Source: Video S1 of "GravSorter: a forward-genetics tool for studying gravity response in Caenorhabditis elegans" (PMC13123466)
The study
The authors build a device of vertical liquid columns to sort C. elegans by how they swim relative to gravity, and test it with different strains and a drug treatment.

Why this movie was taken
To watch individual day-1 adult hermaphrodites in a tall vertical cuvette (10 x 10 mm cross-section), lit from below with red light and viewed from the side; worms appear bright on dark. Left: static diagram of the set-up and force balance. Right: six film panels. Columns, left to right: wild-type N2; cat-2 mutant (lacks tyrosine hydroxylase, needed to make dopamine); cat-2 given L-DOPA, a dopamine precursor (pill drawing). Top row ("Reverse Genetic Screen"): M9 buffer, less dense than the worms. Bottom row ("Forward Genetic Screen"): M9/LUDOX, slightly denser than the worms. The arrow g points down, the direction of gravity. The panel titles are the authors' labels. Recording was at 16 frames per second; playback speed, clock and scale bar are not given.

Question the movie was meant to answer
How do worms of each group orient and move vertically in each liquid?

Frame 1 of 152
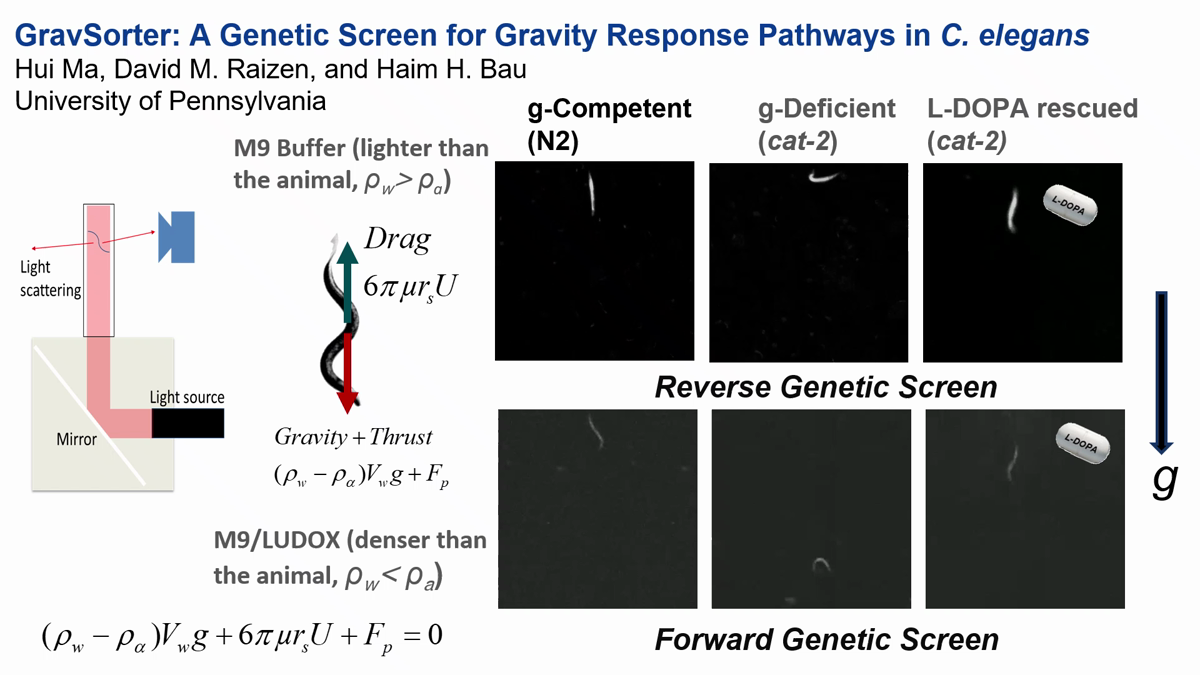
Each animal is an adult worm that swims by contracting its dorsal and ventral body-wall muscles in alternation, sending bends along the body to make thrust. Earlier work reported that wild-type C. elegans turn and swim downward in liquid, and that this needs dopamine signalling. Hermaphrodites make dopamine in eight mechanosensory neurons (CEP, ADE and PDE). Without tyrosine hydroxylase, cat-2 mutants make little L-DOPA from tyrosine; supplied L-DOPA bypasses that step, since the next enzyme, BAS-1, can still convert it to dopamine.

The two liquids help separate steering from passive drift. In M9 a worm sinks even without swimming, so descent alone proves little and orientation matters more. In M9/LUDOX buoyancy lifts it, so sustained descent needs downward-directed thrust.

At the start, the wild-type worm in M9 lies nearly straight along gravity high in the view, and the one in LUDOX is curved and tilted. Both L-DOPA-treated worms are roughly vertical with shallow bends. The cat-2 worms differ: one is hooked and lies mostly across gravity at the top, the other is arched low in the LUDOX column. These could be momentary stroke postures, and heads cannot be told from tails, so swimming direction and any gravity response remain open.

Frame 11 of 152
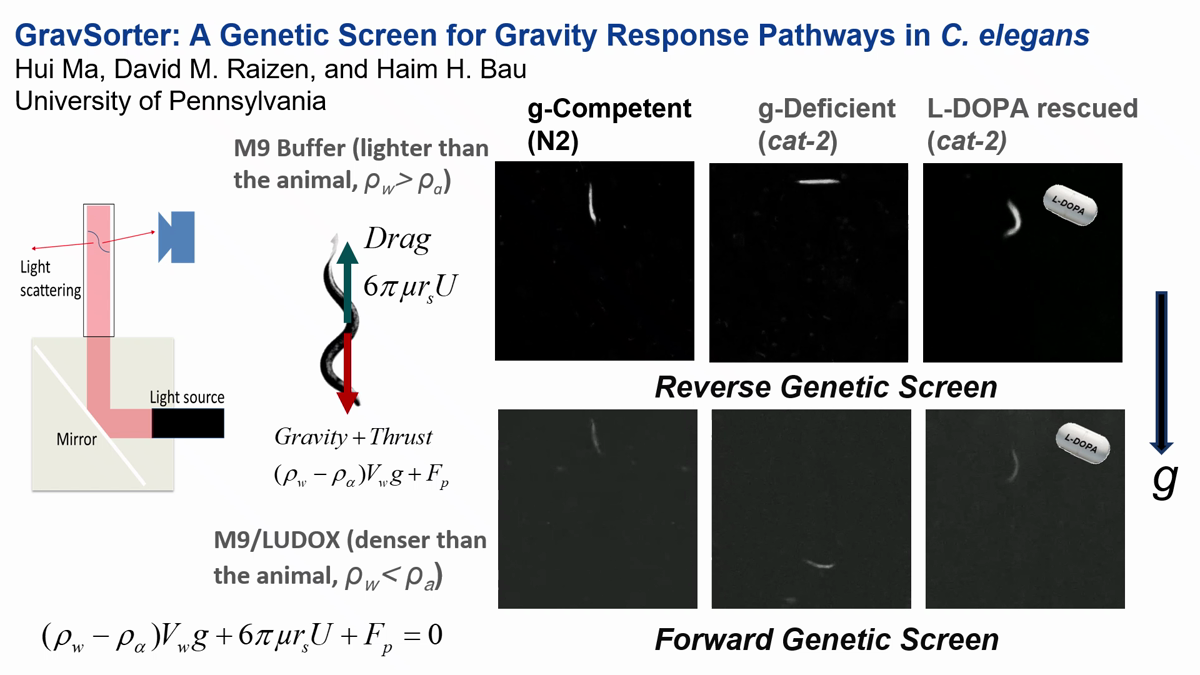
All six groups are probably swimming actively, and the cat-2 motor circuit still drives alternating bends. In M9 the cat-2 worm flips from a U to an arch and then straightens, while its LUDOX counterpart goes from a deep arch to a shallow U. Both L-DOPA-treated worms also reverse their curvature. In C. elegans, cholinergic motor neurons contract muscle on one side while GABAergic neurons relax the other, so reduced dopamine has not abolished this alternation here.

The earlier hooks and arches were therefore stroke phases, but the body axis behind them persists: both cat-2 worms stay mostly across gravity, while the wild-type and L-DOPA-treated worms stay near vertical. That fits an orientation defect rather than paralysis, though starting direction could also explain it.

The wild-type worm in M9 bends little in view, perhaps because its bending plane points toward the camera. It is nevertheless already about a quarter of a body length lower, and the L-DOPA-treated worm nearly as much, while the cat-2 worm has barely sunk; weight and thrust cannot yet be separated. In LUDOX, the vertical shifts are too small to separate from strokes.

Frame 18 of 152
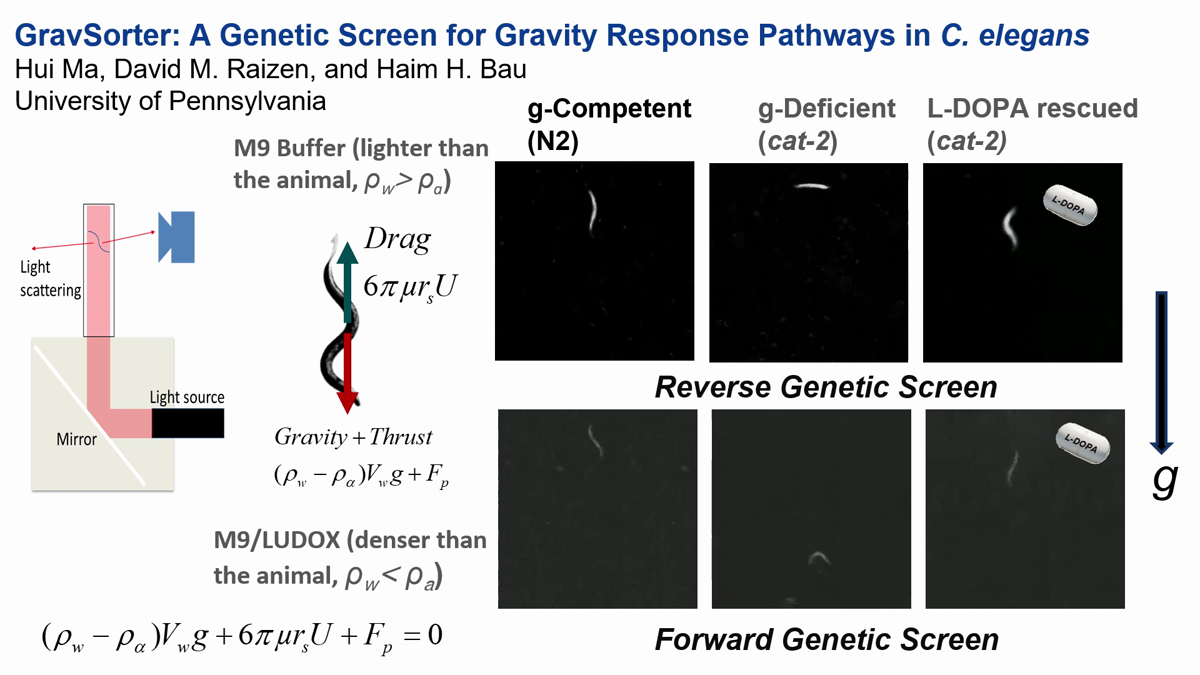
Undulation continues in all groups, and the L-DOPA-treated worm in M9 gives the first clue to which way a worm is swimming. Its curvature reverses, and the new bend forms near the lower end, then shifts toward mid-body as the lower end straightens. In forward swimming, motor neurons and stretch feedback pass bends from head to tail, so this animal is probably head-down. It also descends slightly, but sinking contributes.

The wild-type worm in M9 now bends visibly while its axis stays near vertical, so its earlier straightness was not immobility; it too moves slightly lower. The wild-type worm in LUDOX is about a fifth of a body length below its position at the same stroke phase at the start, against buoyancy, which suggests downward thrust. The L-DOPA-treated worm in LUDOX changes shape with little net movement.

Both cat-2 worms stay across gravity while bending, the LUDOX one going from a shallow U back to a deep arch. That arch sits about a fifth of a body length higher than the arch it began with, as buoyancy would predict. Thrust along such an axis would do little for descent, consistent with impaired orientation rather than lost motility.

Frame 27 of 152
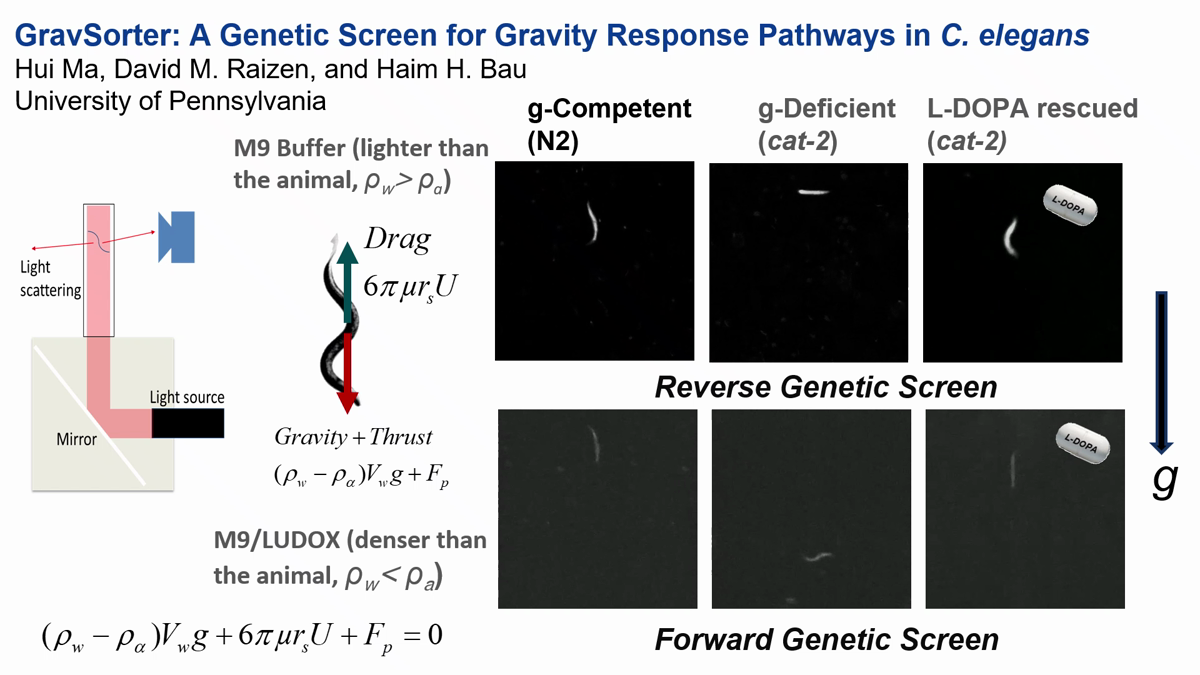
The L-DOPA-treated worm in M9 completes about one full stroke, bowing to one side, then the other and back, and the wild-type worm in M9 keeps a similar rhythm. In both, each new bend appears first near the lower end and then spreads toward mid-body. This strengthens the head-down reading for the L-DOPA-treated worm and suggests the same for wild type.

The cat-2 worm in M9 gives a rough gauge of sinking: it stays across gravity, so its thrust is mostly horizontal, yet it still drifts down. It looks straight but shortens and lengthens, probably because it is bending or turning toward the camera. The wild-type worm descends about twice as far, as expected if thrust adds to weight. Body axis alone may explain little of this, since in earlier work the settling speed of worms depended only weakly on their orientation (PMC8439010).

In LUDOX, the cat-2 worm passes a bend along its body, going from arch to S, without net vertical movement. The wild-type worm edges lower against buoyancy; the L-DOPA-treated worm straightens along gravity and also edges lower, a little less.

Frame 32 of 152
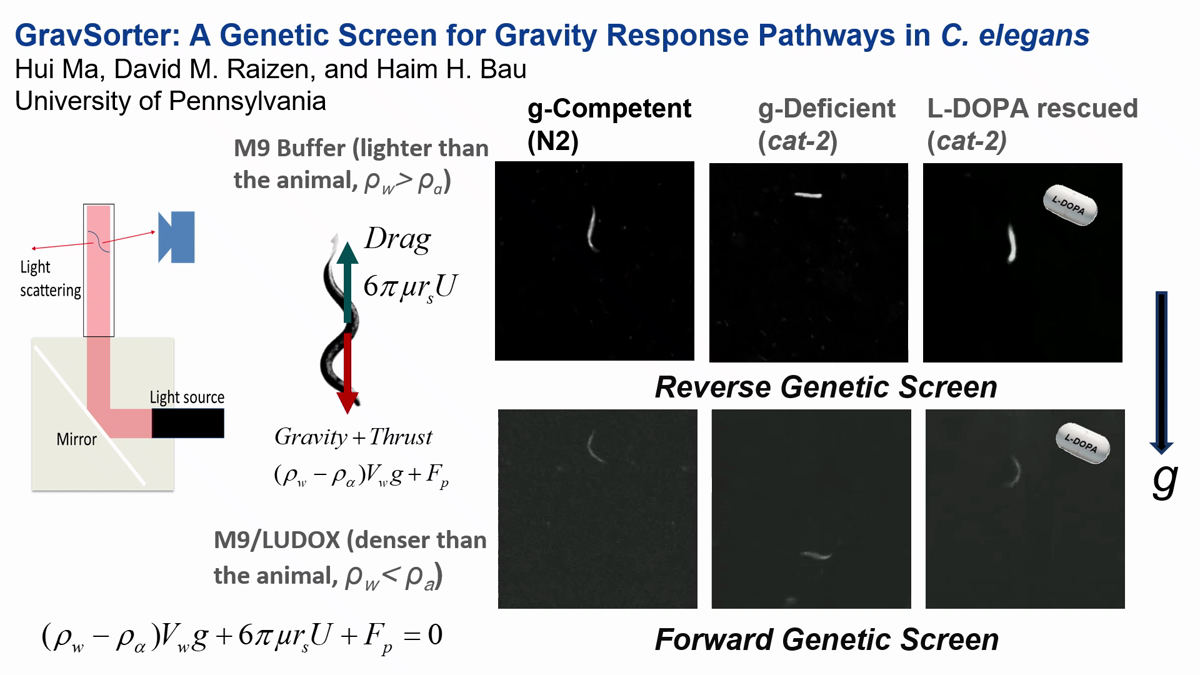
All groups continue beating through about half a stroke. The wild-type and L-DOPA-treated worms in M9 both reverse their curvature; the L-DOPA-treated one passes through an S, with the new bend at its lower end while the old one persists above. That again fits a head-to-tail wave in a head-down animal. Each captured image is held for about two movie frames, so at 16 images per second a full stroke of about 12 movie frames lasts roughly 0.4 s in M9, a rapid swimming rhythm. The vertical worms in LUDOX beat more slowly, about 18 movie frames or 0.6 s per stroke, probably because that liquid is more viscous: raising mechanical resistance is known to lower bending frequency (PMC4277086).

Both vertical worms in M9 move lower by about a sixth of a body length, while the cat-2 worm stays across gravity and sinks less than half as far.

In LUDOX, the cat-2 worm deepens into a U, then relaxes into an S, with one end leading both changes. Its motor wave therefore still propagates, but along a mostly horizontal body. The wild-type worm edges lower again as it curves; the L-DOPA-treated worm gains too little to judge over half a stroke.

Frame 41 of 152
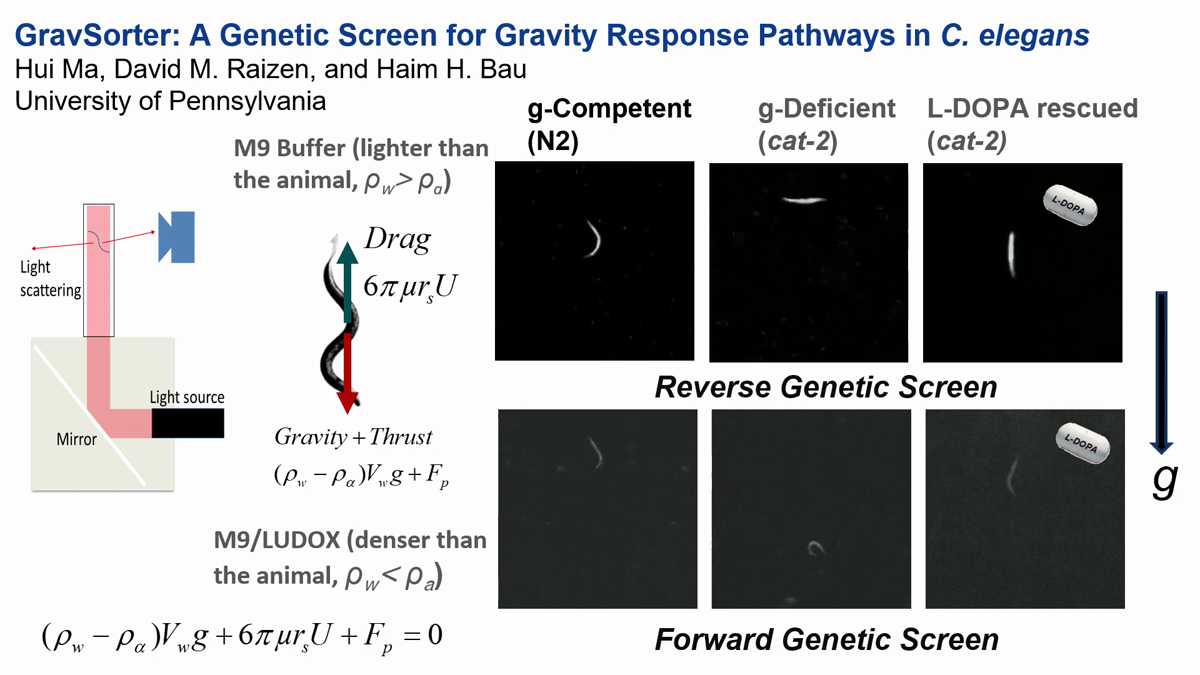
The wild-type worm in LUDOX now looks head-down. As its curvature reverses, it passes through an S whose new bend lies toward the lower end while the old bend remains above, as expected of a wave travelling from head to tail. It is now about half a body length below its start, gaining roughly a quarter of a body length per stroke against buoyancy, which supports downward thrust. The wild-type worm in M9 shows the same lower-end lead and descends about twice as far as the cat-2 worm beside it, which remains across gravity.

That cat-2 worm lengthens in view, hooks one end downward, then straightens toward a shallow U. Some of its bending has come into view, so its earlier straightness was not paralysis. It has also moved sideways by about a third of a body length since the start, toward the end that hooks first, so its thrust does move it, but across gravity. In LUDOX, the cat-2 worm tightens into an arch that sits higher than its previous one: its muscles contract strongly, but thrust is not directed downward and buoyancy lifts it.

The L-DOPA-treated worm straightens along gravity and descends in M9. In LUDOX, its treated counterpart reverses curvature through an S and has come down about a third of a body length since the start, less than wild type but in the same direction.

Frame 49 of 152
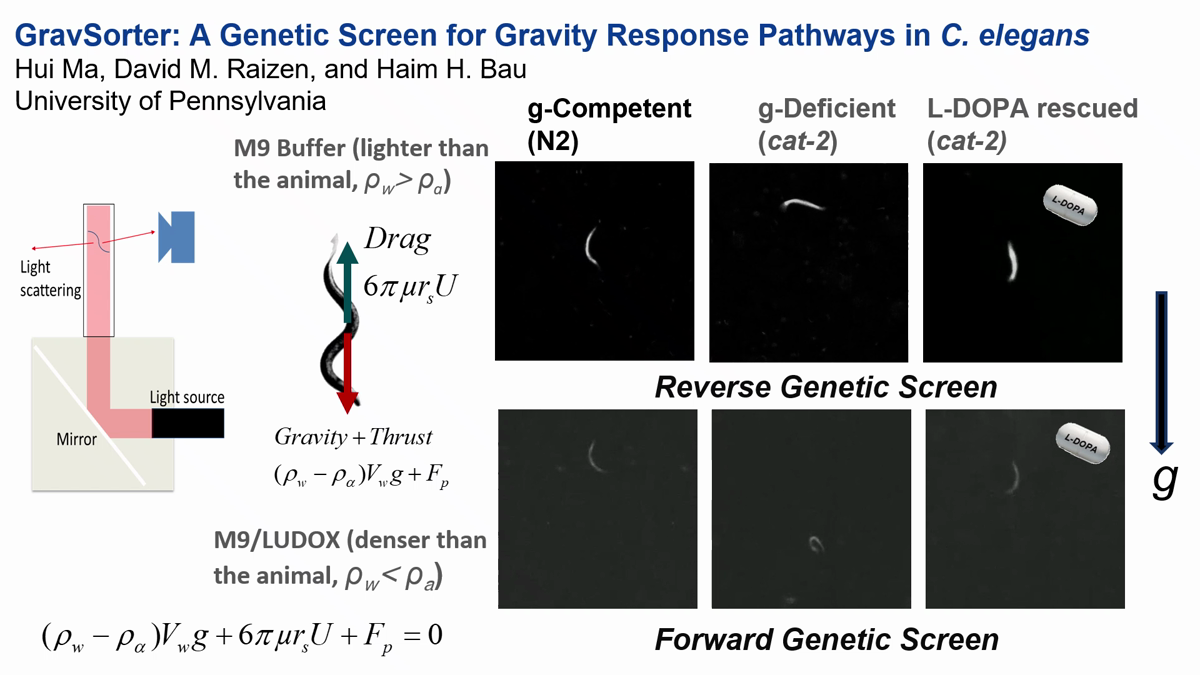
The cat-2 worm in LUDOX departs from the regular rhythm: it stays folded in a tight loop while its wild-type and L-DOPA-treated counterparts reverse curvature. The end that leads its bends curls under first, and the fold lasts noticeably longer than its previous arch, so muscle on one side stays contracted past the usual point of reversal. On surfaces, C. elegans uses such deep bends to reorient; here it could be a turn or a brief coil. The folded worm drifts upward, as buoyancy would carry it.

The cat-2 worm in M9 keeps beating, going from a U through a shallow S to an arch. The arch begins at one end while the old dip remains at the other, so its motor wave still travels, but along a mostly horizontal body, and it sinks only slightly.

The wild-type and L-DOPA-treated worms in M9 reverse curvature near vertical and descend farther, each by about a fifth of a body length or slightly more. In LUDOX, the wild-type worm gains about a sixth of a body length against buoyancy and the L-DOPA-treated worm about half that, continuing its slow descent.

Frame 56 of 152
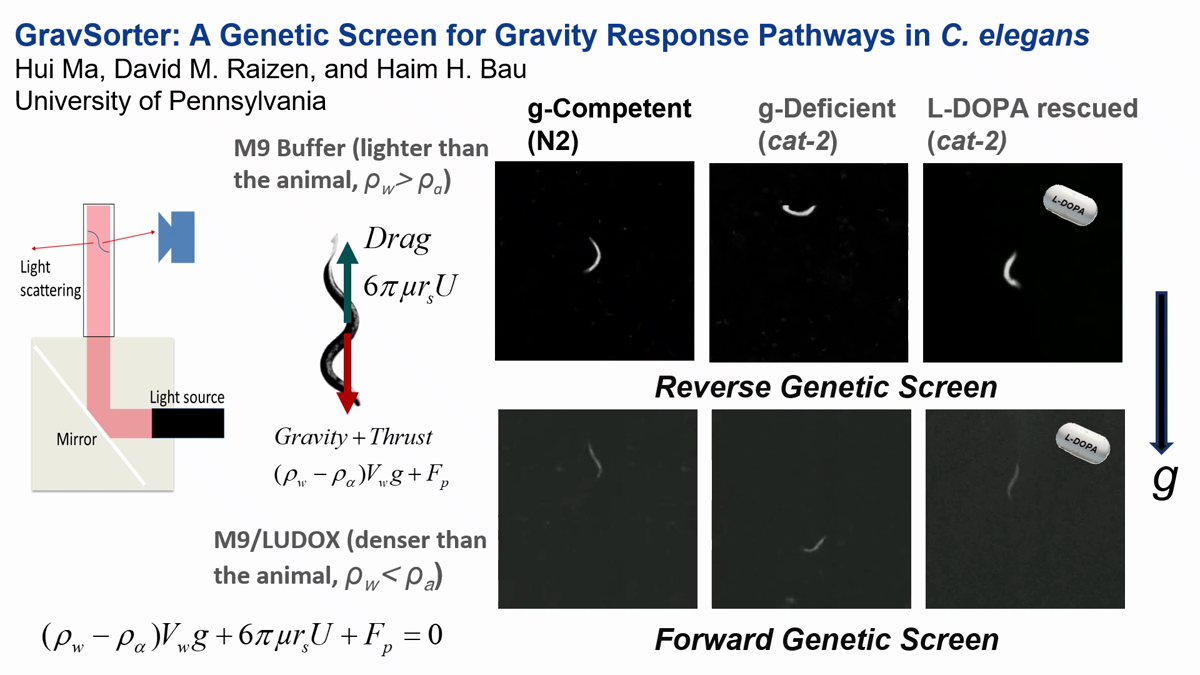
The cat-2 worm in LUDOX comes out of its fold and resumes alternating bends, so the fold was brief and did not stop its swimming. The loop opens into a hook, then an S, then a shallow U, as the contracted side relaxes and a bend forms on the other side. Its body is now oblique rather than nearly horizontal, so the fold may have been a turn. Its midpoint drops as the loop opens, but mainly because the shape changes; with no head visible, this is not evidence of downward steering, and the tilt may be only a stroke phase.

The cat-2 worm in M9 goes from an arch to a U, still across gravity. The wild-type and L-DOPA-treated worms in M9 reverse curvature near vertical and move lower; in the treated worm the new bend again starts at the lower end.

In LUDOX, the L-DOPA-treated worm reverses its lower half while the upper half keeps the old bend, suggesting it too is head-down. Its shift in this short interval is small, as is the wild-type worm's, but both have moved only downward since the start: by nearly half a body length in the treated worm and about three-quarters in wild type. That is more than strokes can explain.

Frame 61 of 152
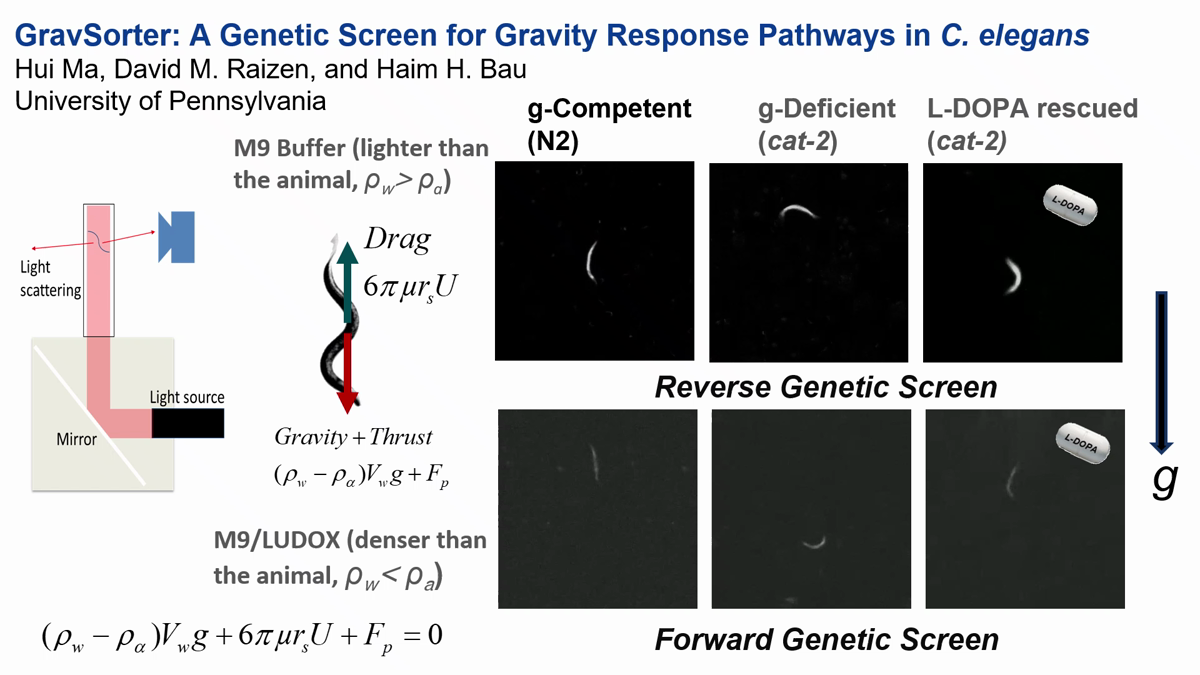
The cat-2 worm in LUDOX swings back across gravity, so the tilt after its fold was probably a stroke phase rather than a lasting turn downward. One-sided contraction draws its oblique, shallow curve into a level U, without clear descent. Its muscles still bend the body strongly, but nothing here suggests that it is steering down.

The L-DOPA-treated worm in LUDOX carries its wave further: the bend in its lower half spreads upward and replaces the old upper bend, leaving a single curve. This strengthens the head-down reading, but it still makes little net descent. The wild-type worm there relaxes from a bow to nearly straight along gravity, edging lower at most.

All three worms in M9 complete a curvature reversal, so low dopamine has not noticeably slowed the cat-2 stroke. It flips from a U to an arch across gravity with scarcely any sinking, while the wild-type and L-DOPA-treated worms descend slightly near vertical. The contrast remains body orientation more than beating, in one animal per condition.

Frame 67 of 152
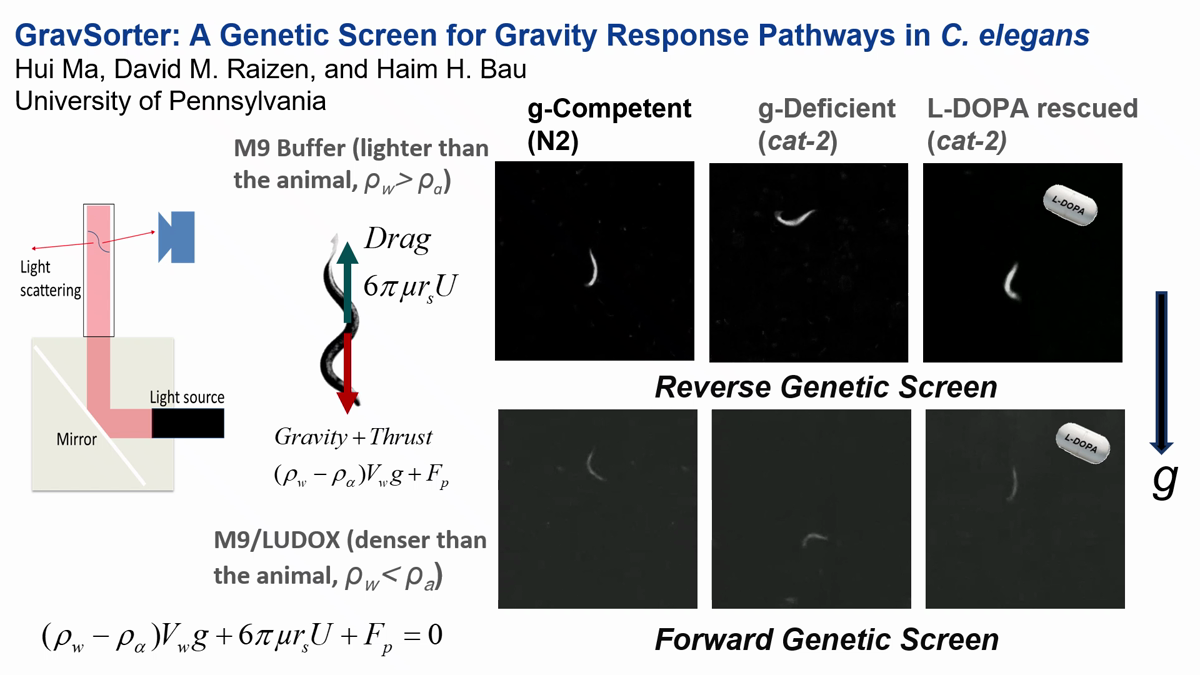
The cat-2 motor circuit still sends an ordered wave along the body, and in M9 this wave now hints at which end is the head. The arch gives way to an S and then a U as a new dip forms at one end and spreads to mid-body, and that same end is already hooking the opposite way. If this is forward swimming, the leading end is the head and thrust is aimed sideways. The worm's path agrees: since the start it has moved more than half a body length sideways toward that end, while sinking about one body length. The cat-2 worm in LUDOX also reverses from one end, going from U to arch, and sits higher than at its earlier arches.

The wild-type and L-DOPA-treated worms in M9 reverse through S shapes near vertical and move lower, the treated one again bending first at its lower end. In LUDOX, the treated worm straightens, then bows the other way, while the wild-type worm deepens its bow; both gain about a tenth of a body length against buoyancy.

